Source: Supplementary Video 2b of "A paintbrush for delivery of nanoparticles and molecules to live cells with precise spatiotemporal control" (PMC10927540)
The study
The authors build a pair of glass micropipettes, one injecting and one aspirating, that holds a tiny volume of reagent between the tips, and use it to bring molecules or particles to chosen places on live cells without touching them.

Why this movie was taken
It tests continuous ("extended") delivery on a live COS-7 cell. Pipettes with 6 µm openings sit about 2 µm from the cell's outer edge, so only the edge is within reach of the flow, which carries CTxB-AF488, a fluorescent cholera toxin B subunit that binds the membrane lipid GM1. Left: confocal fluorescence of CTxB-AF488 in false colour (dark purple low, orange-yellow high), with a dashed line from A (lower right) to B (upper left). Right: intensity along that line, from A to B. The clock runs from 0 to 920 s over 299 frames (about 3 s per frame). Scale bar 5 µm; the plot's position axis is labelled 0-250 µm, which does not match the scale bar, so its unit is unsure.

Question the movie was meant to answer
How does the CTxB-AF488 signal on the cell and along the line change, if at all, during continuous delivery at the edge?

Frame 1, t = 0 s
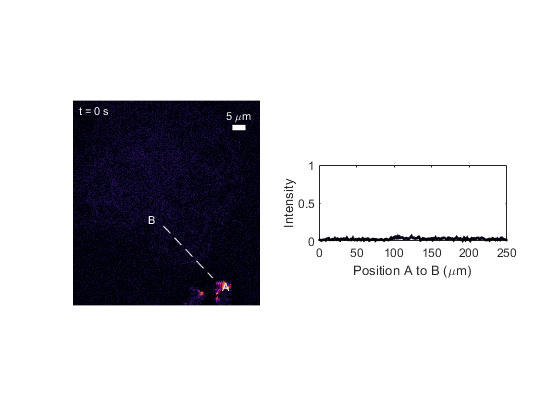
The COS-7 cell is still essentially unlabelled, and its plasma membrane offers GM1, a ganglioside of the outer leaflet, as the receptor for the incoming probe. CTxB is a pentamer that can hold up to five GM1 molecules, so it binds tightly and, in other cell studies, the bound complex diffuses slowly, at roughly a few tenths of a µm²/s or less. The membrane is a continuous fluid sheet, so toxin captured at the edge need not stay there: bound complexes could wander inward, and some could be endocytosed and carried in vesicles. Feeding only the edge tests whether signal remains local or spreads inward, and how fast. At such mobilities, 920 s would allow spread over about 10-30 µm, comparable to the A-B line as judged by the scale bar. Toxin escaping the confined flow would instead label exposed membrane directly, without needing lateral transport.

For now, CTxB-AF488 is concentrated in two small patches by A, probably reagent at or stuck to the pipette tips rather than bound to the cell. The cell body gives only a faint haze, likely autofluorescence or background, and the A-B profile lies near zero, with no clear sign of a labelled edge. This is the baseline for judging later binding.

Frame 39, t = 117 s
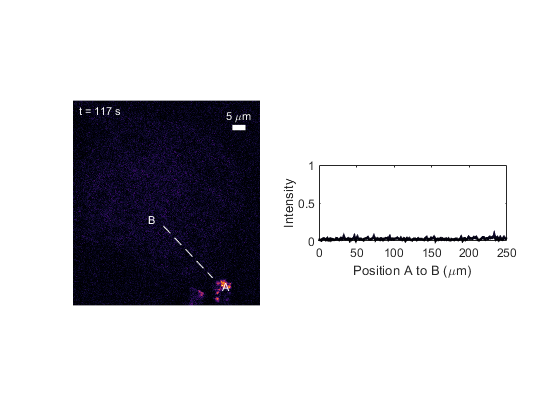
The cell has been brought up to the pipettes but has not taken up a detectable amount of CTxB-AF488. In the first 9 s the whole faint cell body shifts about 6 µm toward the tips, which stay still, and then stops; a rigid jump this fast is repositioning by the experimenter, not migration. From then on the fed edge lies close to the tips, yet the A-B profile stays near zero. Its few small spikes toward B appear in single frames at different positions, as noise would, so they do not indicate toxin-carrying vesicles. The haze over the body shows no lasting rise, so there is no sign that escaped toxin is coating the wider membrane.

The two patches by A keep roughly the same pattern of bright spots, which favours toxin stuck on or held at the tips over a growing pool bound to GM1. Had the edge been well loaded from the start, diffusion at 0.1-0.3 µm²/s could have carried complexes roughly 7-12 µm inward by now, leaving a slope near A. The fluid at A also stays at its starting level of about 0.02, so the likeliest reading is that effective delivery has not begun, although toxin below detection cannot be excluded.

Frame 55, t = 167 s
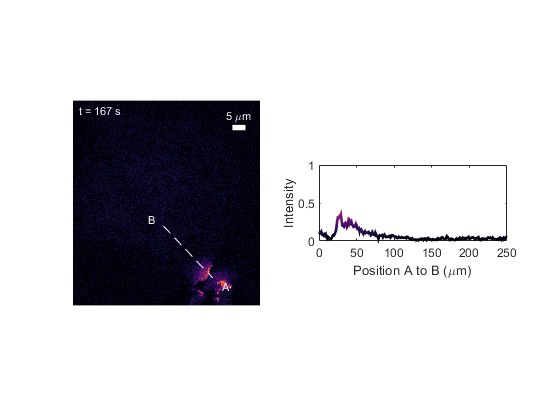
The COS-7 cell's edge is now capturing CTxB-AF488, most likely through GM1. A new labelled patch appears on the cell side of the tips at about 123-127 s and brightens steadily, its peak on the A-B profile rising from about 0.1 to 0.35. The fluid at A, just outside the cell, brightens over the same time, from about 0.02 to 0.07, so free toxin has begun to flow past the edge; the cell was already in place, which makes a late start of delivery the likeliest reason for the earlier flat profile. A dark gap separates the new patch from the tip patch at A and its outer border stays steep and in place, as expected if toxin accumulates on membrane rather than just drifting in fluid.

Signal now falls off inward over roughly 7-8 µm, judged by the scale bar, while the membrane toward B remains at baseline. Diffusion at 0.1-0.3 µm²/s would give about 4-7 µm in 40 s, so lateral spread could explain most of this slope. However, a faint haze now surrounds the tips, so free toxin may be labelling membrane just inside the edge directly. No moving vesicles are visible.

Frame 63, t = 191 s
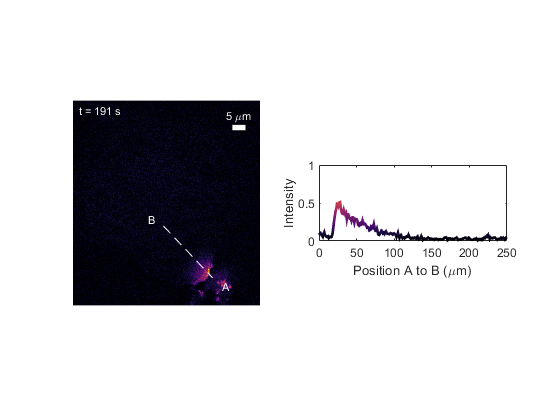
The COS-7 cell keeps loading CTxB-AF488 at the fed edge, and the labelled zone is reaching further inward. The peak on the A-B profile climbs from about 0.35 to 0.5, close to the earlier rate, so the accessible GM1 shows no sign of saturating. The steep outer border holds its place, indicating no detectable retraction or protrusion there.

Inside the edge, the signal fans out in a smoother gradient, fading into baseline about 10-12 µm from the peak by the scale bar. Diffusion at the rates assumed earlier predicts roughly 5-9 µm in the 64 s since labelling appeared, plus a faint tail, so it remains plausible. Yet relative to its peak the slope has broadened little, so much of the apparent advance could be more toxin lifting faint regions above background, including by direct binding.

The profile at A and toward B barely changes, so the dimmer tip patches and distant haze probably reflect display rescaling, not toxin loss.

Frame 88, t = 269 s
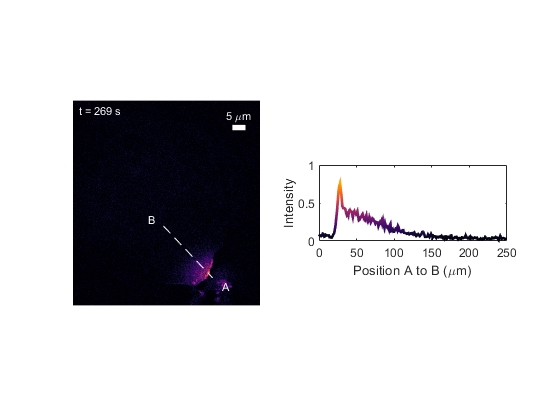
The COS-7 cell keeps collecting CTxB-AF488 at the fed edge while labelled membrane extends further in, a pattern that now favours lateral diffusion of GM1-bound toxin more than the last interval did. The peak on the A-B profile rises from about 0.5 to 0.8, a little slower and less evenly than before, with no plateau to suggest GM1 saturation. About 2-3 µm inside it, signal grows by roughly a third, but 7-8 µm in it about doubles, and baseline is reached near 13 µm by the scale bar. Diffusion at the rates assumed earlier predicts about 7-13 µm in the 142 s since labelling appeared.

The labelled fan ends sharply along the cell's outline, and signal outside, at A, does not rise, so haze in the fluid is unlikely to explain the gain. Weak direct binding inside the edge remains possible. The narrow peak at the rim probably combines ongoing capture with membrane folding around the edge. No moving vesicles are visible.

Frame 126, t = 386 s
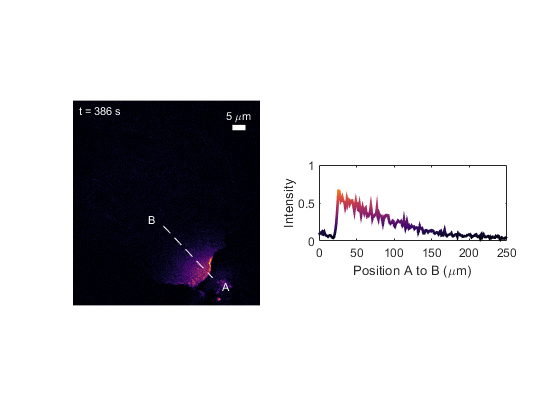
The COS-7 cell is now spreading bound CTxB-AF488 inward, while the rim peak on the line has stopped climbing. That peak fluctuates between about 0.6 and 0.8 and ends near 0.67, so the earlier 0.8 was partly a local high, not steady growth. Membrane 2-3 µm inside rises by about a third, whereas 13 µm in, signal roughly doubles from near baseline; labelling now fades out about 18-20 µm from the peak by the scale bar.

Diffusion at the assumed rates predicts about 10-18 µm in 259 s, so GM1-bound toxin wandering through the membrane fits well. Signal at A stays near 0.08, again arguing against a spreading fluid haze and showing that free toxin is still being supplied at a steady level. The rim may be near a balance between capture and inward escape; local GM1 saturation or shifting edge folds are alternatives, especially as the rim just beside the line remains bright. A second peak about 2 µm inside stands out from about 287 to at least 340 s before it blends into the slope. It keeps its place throughout, so a fold or toxin cluster fits better than a vesicle travelling inward.

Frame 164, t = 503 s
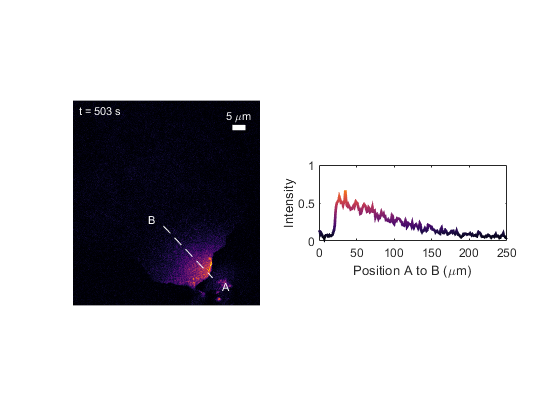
The COS-7 cell is still carrying CTxB-AF488 inward, while the narrow rim peak on the line has faded. The peak reaches 0.7-0.8 until about 445 s, then falls to 0.5-0.6, level with membrane just behind it. As it fades, the outer border moves outward by about 0.2-0.3 µm and membrane 2-3 µm inside remains near 0.5, so general bleaching explains this poorly. Fluid at A also holds steady near 0.07, which argues against a weaker toxin supply. A fold or thickened edge flattening as the rim edges forward is more likely.

Farther in, signal about 11-14 µm from the rim rises by roughly a third above baseline, and 13-18 µm in by nearly a half, while the labelled fan widens within the cell outline. The point where label stands 0.05 above baseline moves from about 16 to 19 µm inside, a gain of a fifth. That is what diffusion predicts, because its reach grows with the square root of time since labelling began. Spreading sideways also dilutes the toxin. The speckles behind the rim could be clusters, folds or early endocytic structures, but none can be followed inward.

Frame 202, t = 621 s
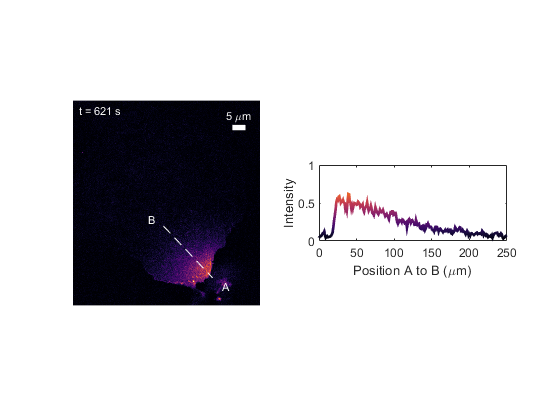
The COS-7 cell's rim is close to a balance, with CTxB-AF488 captured about as fast as bound toxin leaves it through the membrane. The rim stays near 0.5-0.6 on the A-B profile, apart from brief highs near 0.7. Had feeding stopped, diffusion at the assumed rates should have visibly drained the rim within about two minutes, and free toxin at A is still near 0.07, so capture probably continues. GM1 saturation or poorly mobile toxin clusters could also help hold the level.

Inside, the balance does not hold: signal 8-14 µm from the rim rises only by about 5-10% above baseline, but 13-23 µm in it rises by nearly a third, and the front of the label moves from about 19 to 21 µm. The cell is therefore still passing toxin from the edge to deeper membrane, with an advance close to the 15% that diffusion predicts since 503 s. The outer border pushes out by a few tenths of a µm near 537 s and returns by about 590 s, a reversible edge movement. No signal moves steadily inward, so vesicle traffic remains undetected, while a few bright specks at the rim beside the line could be clusters or folds.

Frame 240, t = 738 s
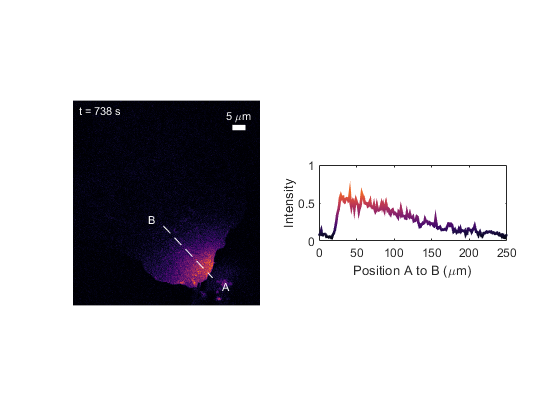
The COS-7 cell's rim gains and then loses a narrow CTxB-AF488 peak, while bound toxin keeps accumulating in the membrane inward of it. On the A-B profile the peak climbs from about 0.6 to 0.95 by 679 s, then returns to about 0.6. Membrane 2-3 µm behind it stays near 0.5, so this is not a general surge in loading. Freely diffusing complexes would blur a peak about 1 µm wide within seconds, so a temporary fold or ruffle stacking labelled membrane is the likeliest cause; a toxin cluster or a small focus change is possible. The outer border draws inward by about 0.2-0.3 µm as the peak grows, whereas the earlier rim peak faded as the border moved out, so the peaks probably follow edge shape.

Deeper in, signal 8-14 µm from the rim rises by roughly a quarter to a third above baseline, and 18-20 µm in by nearly a half. This agrees with continued capture and diffusion, as the front of the label moves from about 21 to 23 µm, near the 11% growth in reach expected over this interval. Bright specks gather behind the rim, but none can be followed as inward-moving vesicles.

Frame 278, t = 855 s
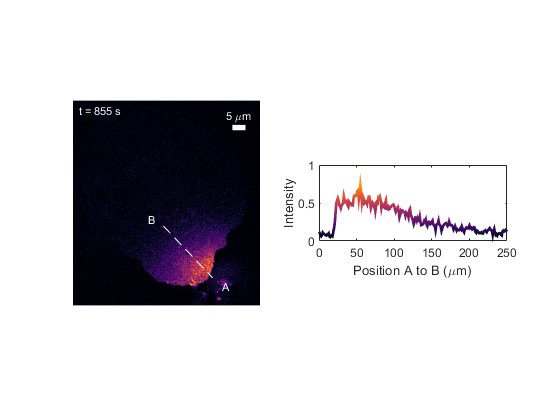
The COS-7 cell is filling in the membrane just behind its fed edge while CTxB-AF488 goes on creeping deeper. On the A-B profile the rim holds at 0.5-0.6, but the level shoulder behind it widens from about 3-4 to 6-7 µm by the scale bar. Signal 11-18 µm inside rises by about 15% above baseline and 18-23 µm in by about a quarter, and the label is now clearly above baseline as far as B. Diffusive reach should have grown only about 9%.

A nearly flat shoulder means little net diffusion across it, so the simple picture of a narrow source at the rim feeding a steady inward slope looks incomplete. Toxin binding over several µm, which the haze around the nearby tip makes plausible, or GM1 locally near saturation could flatten it. A weakening supply is less likely, because free toxin at A holds near 0.07-0.08.

The outer border returns outward by about 0.2 µm, so the earlier slight retraction was a reversible edge fluctuation. A bright speck about 3 µm behind the rim recurs from about 790 s, reaching nearly 0.9 on the line at 855 s; staying in one place, it is more likely a fold or toxin cluster than an inward-moving vesicle.

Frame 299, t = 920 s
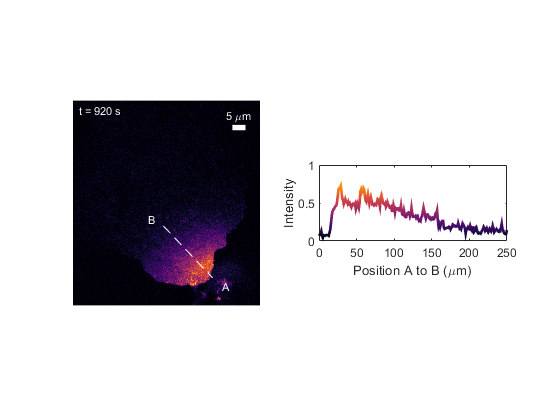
The COS-7 cell ends the movie with its fed rim still loaded and bound CTxB-AF488 still creeping inward. From about 899 s a narrow rim peak returns, reaching 0.75, while the outer border advances about 0.5 µm. Membrane just behind stays near 0.5, so a small protrusion or fold stacking labelled membrane is likelier than a burst of capture. The speck about 3 µm behind the rim persists without moving inward, again fitting a fold or cluster better than a vesicle.

Signal rises by about 10-20% from 11 µm inside all the way to B, with a smooth slope once neighbouring frames are averaged. A few faint spots 15-23 µm from the rim have brightened over the last minutes without moving; they could be endosomes or membrane lying over organelles.

Overall, the label 0.05 above baseline lay about 5 µm inside after 40 s, 16 µm after 259 s and 23 µm after 611 s, and is now past B, about 24 µm from the rim. Distance squared grew nearly in proportion to time, the mark of diffusion. A one-dimensional estimate gives about 0.2 µm²/s, or 0.3-0.5 if sideways spread is allowed for; photobleaching recovery in COS-7 cells gave 0.17 ± 0.12 (PMC3325267). Lateral diffusion of GM1-bound toxin from a maintained edge supply remains the best explanation, though direct binding, partial GM1 saturation and undetected endocytosis cannot be excluded.

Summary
CTxB-AF488 binds GM1 in the outer leaflet of the COS-7 plasma membrane. Delivery at one edge lets the cell capture toxin there, and bound complexes can then wander through the continuous, fluid membrane. The cell was moved about 6 µm up to the tips in the first 9 s but stayed essentially unlabelled until about 123-127 s, when free toxin also first appeared in the fluid at A; delivery probably began then. The rim loaded quickly, to about 0.5 on the A-B profile at 191 s and 0.8 by 269 s. It fluctuated between 0.6 and 0.8 until about 445 s, then mostly held at 0.5-0.6 apart from brief peaks, as expected if capture roughly balanced inward loss.

Signal faded out about 10 µm from the rim at 191 s and 18-20 µm at 386 s, by the scale bar. The front then slowed but never stopped, and the membrane behind it filled in. By 920 s a weak signal, about 0.12 against 0.03 at the start, reached B, roughly 24 µm inside, so that is a minimum reach. Lateral diffusion fed from the edge is the likeliest cause.

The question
CTxB-AF488 signal does change: it appears at the fed edge, rises, then spreads inward as a graded fan bounded by the cell outline. On the line, the flat profile at 0 s becomes a steep rim with a short slope (191 s), a longer slope (386 s), then a broad shoulder and raised tail (738 and 920 s). Signal outside the cell at A rises from about 0.02 to 0.07 when labelling starts and then stays there, so supply looks steady.

The movie answers clearly how the signal changes, and only partly why. The front's distance squared grows nearly in proportion to time, as diffusion predicts. If the scale bar is right, a one-dimensional estimate gives about 0.2 µm²/s, and 0.3-0.5 with sideways spread; photobleaching recovery in COS-7 cells gave 0.17 ± 0.12 (PMC3325267). Direct binding by escaped toxin, saturation and undetected endocytosis remain possible. The uncertain position axis and the shape of the fan keep this coefficient rough.

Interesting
1. Membrane behind the rim becomes a nearly level shoulder, 6-7 µm wide by 855 s. Toxin could bind over a wider area, as the haze near the tip suggests, or GM1 could be near saturation; a weakening supply is less likely because A stays constant. The shoulder is fairly certain, its cause is not. Varying toxin dose, stopping delivery mid-movie and photobleaching the shoulder would separate these.

2. The rim gains and loses narrow peaks (near 679 s and from 899 s) while its border shifts by about 0.2-0.5 µm. The link is loose: one peak grew as the border drew in, the last as it moved out. Ruffles or folds stacking labelled membrane are a moderately confident reading. A second, uniform membrane dye would show whether the peaks are membrane rather than toxin density, and actin inhibition should reduce them.

3. Bright specks gather behind the rim, one recurring about 3 µm in, and faint spots 15-23 µm in brighten late, yet none is seen moving inward. They may be toxin-GM1 clusters, folds or endocytic structures; confidence is low at this resolution. Confocal imaging with endocytic markers, plus quenching of surface AF488 with an antibody, would show whether they are internalized.

